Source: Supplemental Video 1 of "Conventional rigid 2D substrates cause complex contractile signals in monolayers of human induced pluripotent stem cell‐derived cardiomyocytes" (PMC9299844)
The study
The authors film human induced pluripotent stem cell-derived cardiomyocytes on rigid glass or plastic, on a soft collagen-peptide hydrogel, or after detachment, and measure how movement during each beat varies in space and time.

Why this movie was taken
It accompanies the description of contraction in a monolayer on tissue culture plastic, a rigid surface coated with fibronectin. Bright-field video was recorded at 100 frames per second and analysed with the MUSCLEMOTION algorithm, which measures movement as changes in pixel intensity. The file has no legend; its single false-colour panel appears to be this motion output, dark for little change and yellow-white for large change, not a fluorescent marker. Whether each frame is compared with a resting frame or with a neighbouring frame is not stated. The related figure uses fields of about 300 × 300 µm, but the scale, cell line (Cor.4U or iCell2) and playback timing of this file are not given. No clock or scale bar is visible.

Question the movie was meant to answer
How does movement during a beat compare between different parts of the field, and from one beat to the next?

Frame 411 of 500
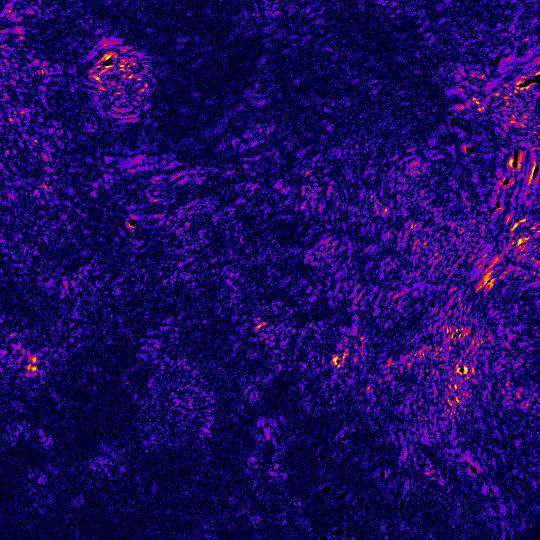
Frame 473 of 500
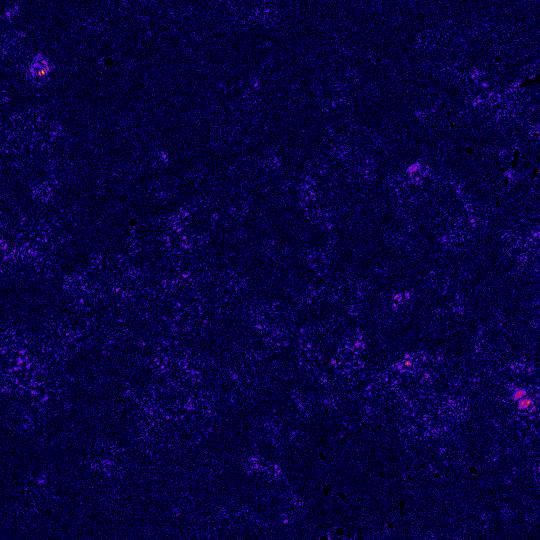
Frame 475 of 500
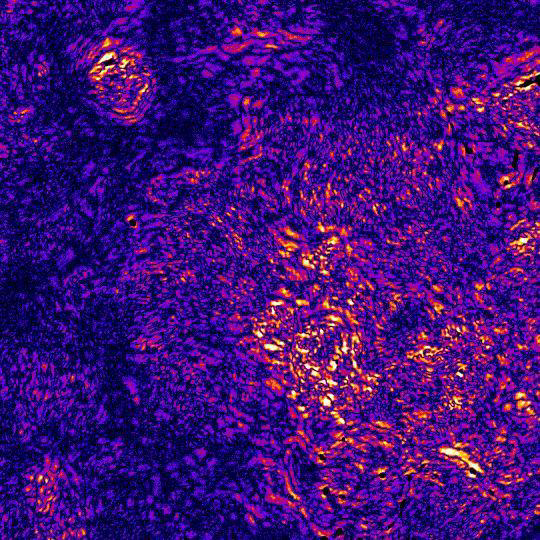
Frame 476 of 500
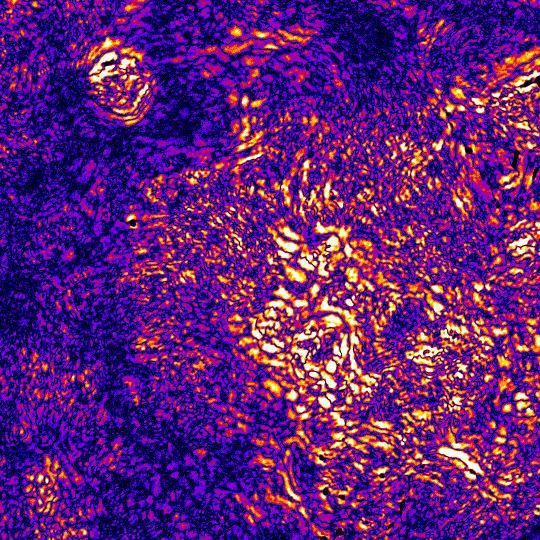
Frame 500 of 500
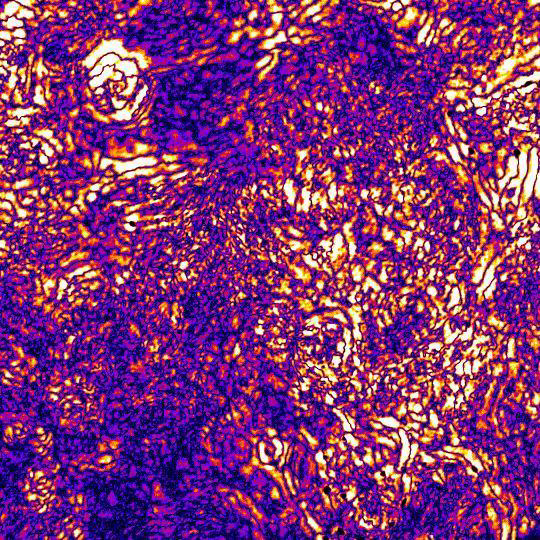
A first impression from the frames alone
Central cells appear to reverse direction in mid-contraction, in every beat. Seen: the central motion signal peaks a few frames after onset, falls to about half (257, 371 and nearby frames), then returns before the sheet relaxes. It does this in all five beats. The returning pattern matches the first one slid about 1% of the field width toward the upper right (notes). Inference: the cells swing through rest to the opposite side as neighbours out-pull them, so a mean motion trace with two humps would not mean two contractions or early relaxation. A rival reading is a limit of the readout: if displacement passes one repeat of a quasi-periodic texture, intensity difference can fall while displacement keeps growing.

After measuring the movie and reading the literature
Central "twice-moving" heart cells swing past rest
In one sheet of human stem cell-derived heart cells on plastic, the central cells that seem to "contract twice" in each of five beats are first displaced one way, pass close to rest, and are then displaced the opposite way, so their two motion humps are opposite displacements and need not be two contractions.

What could not be tested comes first: the raw bright-field frames are not supplied, the second movie is the same recording recompressed, and no force, strain or calcium is available. Everything below is one sheet, five beats.

Heart cell sheets on plastic often give several humps of motion per beat. The movie shows only the unsigned difference from rest, so a second hump could be a new contraction or the same cells displaced the other way. Direction can still be recovered: if texture moves by u, the difference pattern is centred half of u from rest. Synthetic textures confirmed this.

The first reader's observation holds. In the centre the signal peaks, drops to about half and recovers in every beat. The recovered pattern is the first one slid about 5 px right and 5 px up in five of five beats, at r about 0.48 against at most 0.23 for mismatched patches. Near-rest frames lie roughly halfway along that slide. The cells thus go about 6 px left and down, pass close to rest, and end about 4 px right and up. Of 42 tiles scorable in at least four beats, 15 reversed and 15 kept direction in at least four beats; the reversing ones form a block from the centre rightward.

Overshoot past a repeating texture would slide the pattern away from rest as the signal falls; it slides back in 84 of 87 reversing tile-beats, and the pattern has no repeat at that lag. A second pull in the same direction would return the pattern to its first position; it does not.

Several measurements limit the claim. Seven of 33 dipping tiles kept direction and 12 could not be scored, so a dip alone does not mean reversal. The dip is not to baseline. Trajectories right of centre follow intensity poorly (r about 0.5) and drift late. With banded textures the classifier cannot exclude sideways motion. Stretch between regions was not measurable.

Neighbours out-pulling these cells is the natural cause, given uniform action potentials and loss of multi-peaks on detachment, but it is inferred. The paper reports the double humps, says centre cells "seem to contract twice", and models stretch between unequal cells; one model curve looks like a rectified reversal. Figures 5, 6 and 7 show unsigned peaks only. What is left as new is the measured sign, so this is a new case of a known kind.

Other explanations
1. Overshoot past a texture repeat. For: MUSCLEMOTION can misreport repetitive patterns; a banded synthetic texture gives 3/64 false reversals and one aliased shift of (6.2,-5.3). Against: overshoot should slide the pattern further from rest as signal falls; 84 of 87 reversing tile-beats slide back, and the reference pattern has no side-lobe at (5,-5) (0.12). About 4%.
2. Relaxation then a second pull in the same direction. Predicts return to shift (0,0), where r is 0.13 in the centre. About 2% for the centre, but it or a partial release may explain the 7 dipping tiles that keep direction.
3. Sideways rotation of displacement, not reversal. With a banded texture the classifier cannot tell (29/64 called reversal), with random texture 4/64. In the centre the best shift is along the first-swing axis at r 0.48, so not main there; rotation is likely part of the path elsewhere and in the third hump. About 4%.
4. Focus or shape change without displacement. Predicts a match at the rest offset (about 3,-3) or none; observed beyond it. May explain the non-zero dip. Under 3%.
5. Cause is cell-to-cell calcium or timing difference and not pure mechanics. The paper shows matching action potentials and loss of multi-peaks on detachment, but its own model starts from unequal calcium; not separable here.
6. Drift, splicing, compression: same slide in 5 beats, no duplicate frames; excluded.

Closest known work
Nearest: PMC9299844 (source, opened): same cells, same double peak, stretch model. Left as new: the sign of displacement measured in the cells. PMC5805275 (MUSCLEMOTION, opened passages): absolute differences, no vector orientation, trouble with repetitive textures; no two-humped trace from reversal in the passages read. PMC13574337 (eLife, opened passages): sarcomere tug-of-war and over-extension on stiffer gels; same principle, but sub-cellular and largely random between beats, whereas this is multicellular and repeats in 5 of 5 beats. PMC7511828 (opened passages): motion vectors in hiPSC-CM sheets, fast and slow relaxation; no mid-contraction reversal in the passages read. PMC6895104 (opened passages): displacement and strain maps of beating tissue; no reversal found. PMC13378479 (opened passages): single versus multiple peaks on glass versus gels, no direction. PMC8886216 (opened, keyword search only): nothing relevant. PMC10716988 (abstract only): early shortening then rebound stretch in dyssynchronous ventricles.

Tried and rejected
Replication in Video 2: same recording. Texture overshoot: rejected. Same-direction second contraction in the centre: rejected. The wider claim that every dip is a reversal: rejected, 7 of 33 dipping tiles keep direction. Chained trajectories late in relaxation and right of centre: not trusted. Third hump direction: r about 0.15, open. Local stretch: too few scorable strips. Integer-pixel map superseded by a check. Tile classifier on banded texture cannot separate sideways motion.

